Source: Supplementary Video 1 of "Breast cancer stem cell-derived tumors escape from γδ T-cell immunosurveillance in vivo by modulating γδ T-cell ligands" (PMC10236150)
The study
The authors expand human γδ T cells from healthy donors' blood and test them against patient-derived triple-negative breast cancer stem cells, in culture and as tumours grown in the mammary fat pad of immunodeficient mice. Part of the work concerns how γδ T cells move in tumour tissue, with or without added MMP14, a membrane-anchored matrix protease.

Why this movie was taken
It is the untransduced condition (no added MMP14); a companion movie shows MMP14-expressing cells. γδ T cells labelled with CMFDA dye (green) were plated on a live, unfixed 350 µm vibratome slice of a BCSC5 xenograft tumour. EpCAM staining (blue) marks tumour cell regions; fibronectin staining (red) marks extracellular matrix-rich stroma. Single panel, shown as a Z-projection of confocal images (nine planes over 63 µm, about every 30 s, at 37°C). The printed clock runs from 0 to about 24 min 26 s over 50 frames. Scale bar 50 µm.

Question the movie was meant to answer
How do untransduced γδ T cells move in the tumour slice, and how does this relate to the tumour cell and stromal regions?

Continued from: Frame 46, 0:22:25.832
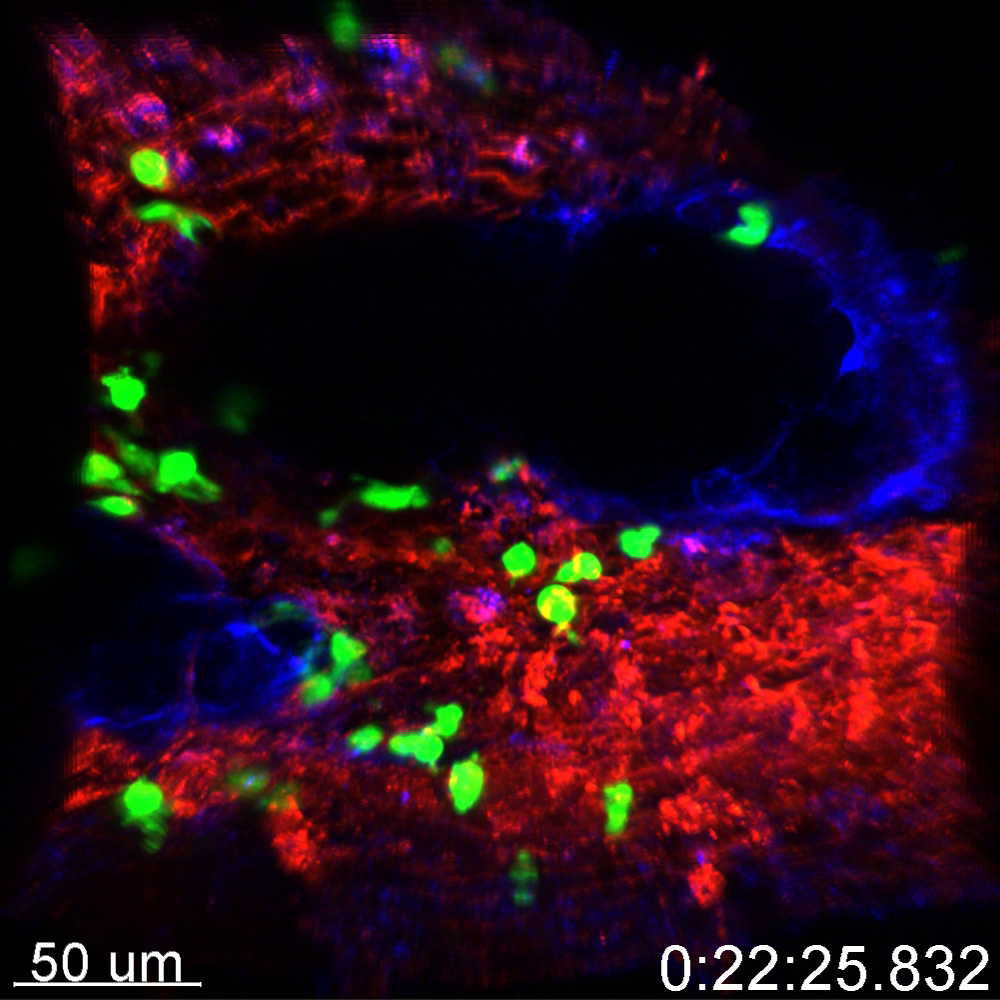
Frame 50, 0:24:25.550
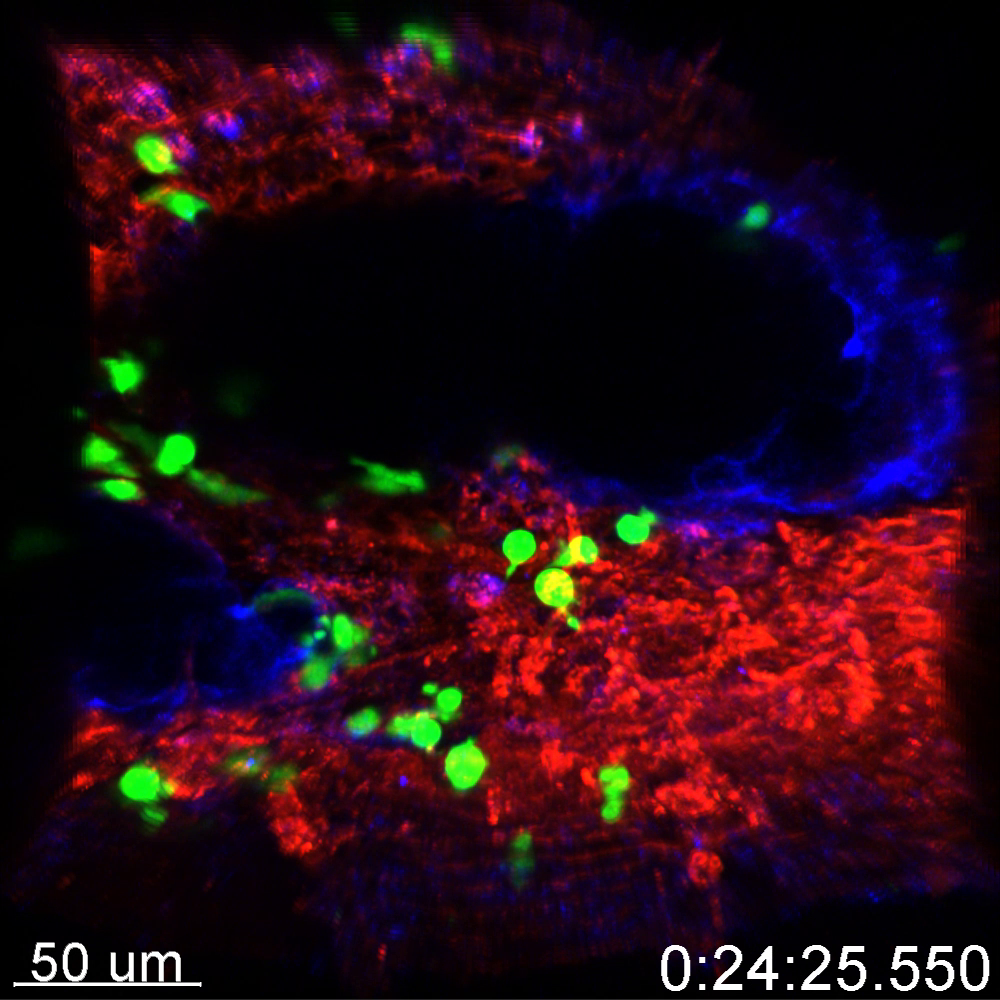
By the end, a few γδ T cells still migrate through stroma while most stay anchored, and neither tumour nest shows convincing entry. Where the nests lie closest, the dim cell pulls away from its bright neighbour, stretching about 8 µm in two minutes on the same side from which it had arrived. The neighbour rounds up. The two cells therefore met and parted rather than slipping past each other. The traveller at the outer edge brightens, bends into an arc and shifts about 9 µm sideways, so it is still motile and in view.

Several stromal cells round up. One keeps a lengthening thin tail, likely an adherent protrusion, and another pushes out a small knob. At the smaller nest, the labelled specks beside the contacting cells persist as round beads, perhaps T cell blebs or shed fragments, and the arc remains; tumour cell killing cannot be inferred. The large-nest rim cell shrinks steadily to well under half its area over two minutes and dims, but EpCAM changes alongside it, so a depth shift is as likely as inward movement.

Without added MMP14, these cells move but are largely confined to stroma and nest borders over 24 minutes.

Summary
Γδ T cells without added MMP14 crawl through fibronectin-rich stroma, probably amoeboidly, but few travel far in 24 minutes. From the start most lie in stroma, with a few touching tumour nest borders. One cell on the fibronectin strands above the nests runs at 6 to 8 µm/min until about 10:27, stalls and reverses near 10:57, then returns at up to 12 µm/min until about 18:30. It leaves the strands toward the outer edge and ends about 33 µm from its start after a path of roughly 155 µm. The cell on the band between the nests also turns back, near 4:30, and the stromal-edge cell retreats and returns. Others probe, bleb or trail tethers. The rounded cells below the large nest keep their place to within about 4 µm while the tissue slides 13 to 18 µm between 13:57 and the end, so they are held. At the smaller nest, a ring of labelled cells opens into two compact bodies by about 11:30; contact lasts, with specks from about 17 minutes and an arc that appears briefly near 12:27 and again from 20:30. Around the round space and along the large nest's core, fibronectin and EpCAM signals fall by about 90% or more while the dense stroma barely changes, so tissue there probably leaves the imaged depth; fading of cells in that region is not evidence of entry or death.

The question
The movie answers this partly. Untransduced γδ T cells move mostly in stroma, where a minority crawl along fibronectin strands or bands, often doubling back, and most change shape without net travel (0:00, 6:58, 13:57 and 18:56). At tumour borders they probe or remain in contact, as at the smaller nest from 0:00 to 24:25 and on the large nest's rim, without clear entry. Depth projection and tissue drift prevent firm exclusion of entry, and few cells travel. Whether fibronectin guides or blocks them is not tested. In the companion slice, many MMP14-expressing cells overlap EpCAM regions from the first frame, and 9 of 21 automatically tracked cells moved more than 10 µm, against 4 of 32 here. That fits more movement with MMP14, but the tracking misses dim cells, the tissues differ and each condition is one slice, so replicates are needed.

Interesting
1. The travelling cell reverses along the same strands (10:27, 13:57, 18:56), and two other motile cells also double back. Strands may act as two-way tracks for local search, giving little net progress; CD8 T cells in human ovarian tumour slices do the same where matrix confines them (PMC4600956). Fairly sure of the reversals, unsure of the cause. Test: three-dimensional tracking with drift correction and fibre imaging, comparing reversal rates on and off strands.

2. Rounded stromal cells stay in place, and two have thin tails by 24:25. They could be held by integrins or trapped in pores, limiting the migrating pool. Sure that they are held, unsure of cause. Test: integrin blockade, with myosin inhibition and a viability dye.

3. Labelled cells first ring a rounded structure at the smaller nest, then round up beside it with specks and an arc (6:58, 10:27, 18:56, 24:25). This might be a lasting synapse, membrane transfer, or damage to the T cells themselves. Contact is likely; function is a guess. Test: calcium and caspase reporters, plus perforin or γδ TCR blockade.

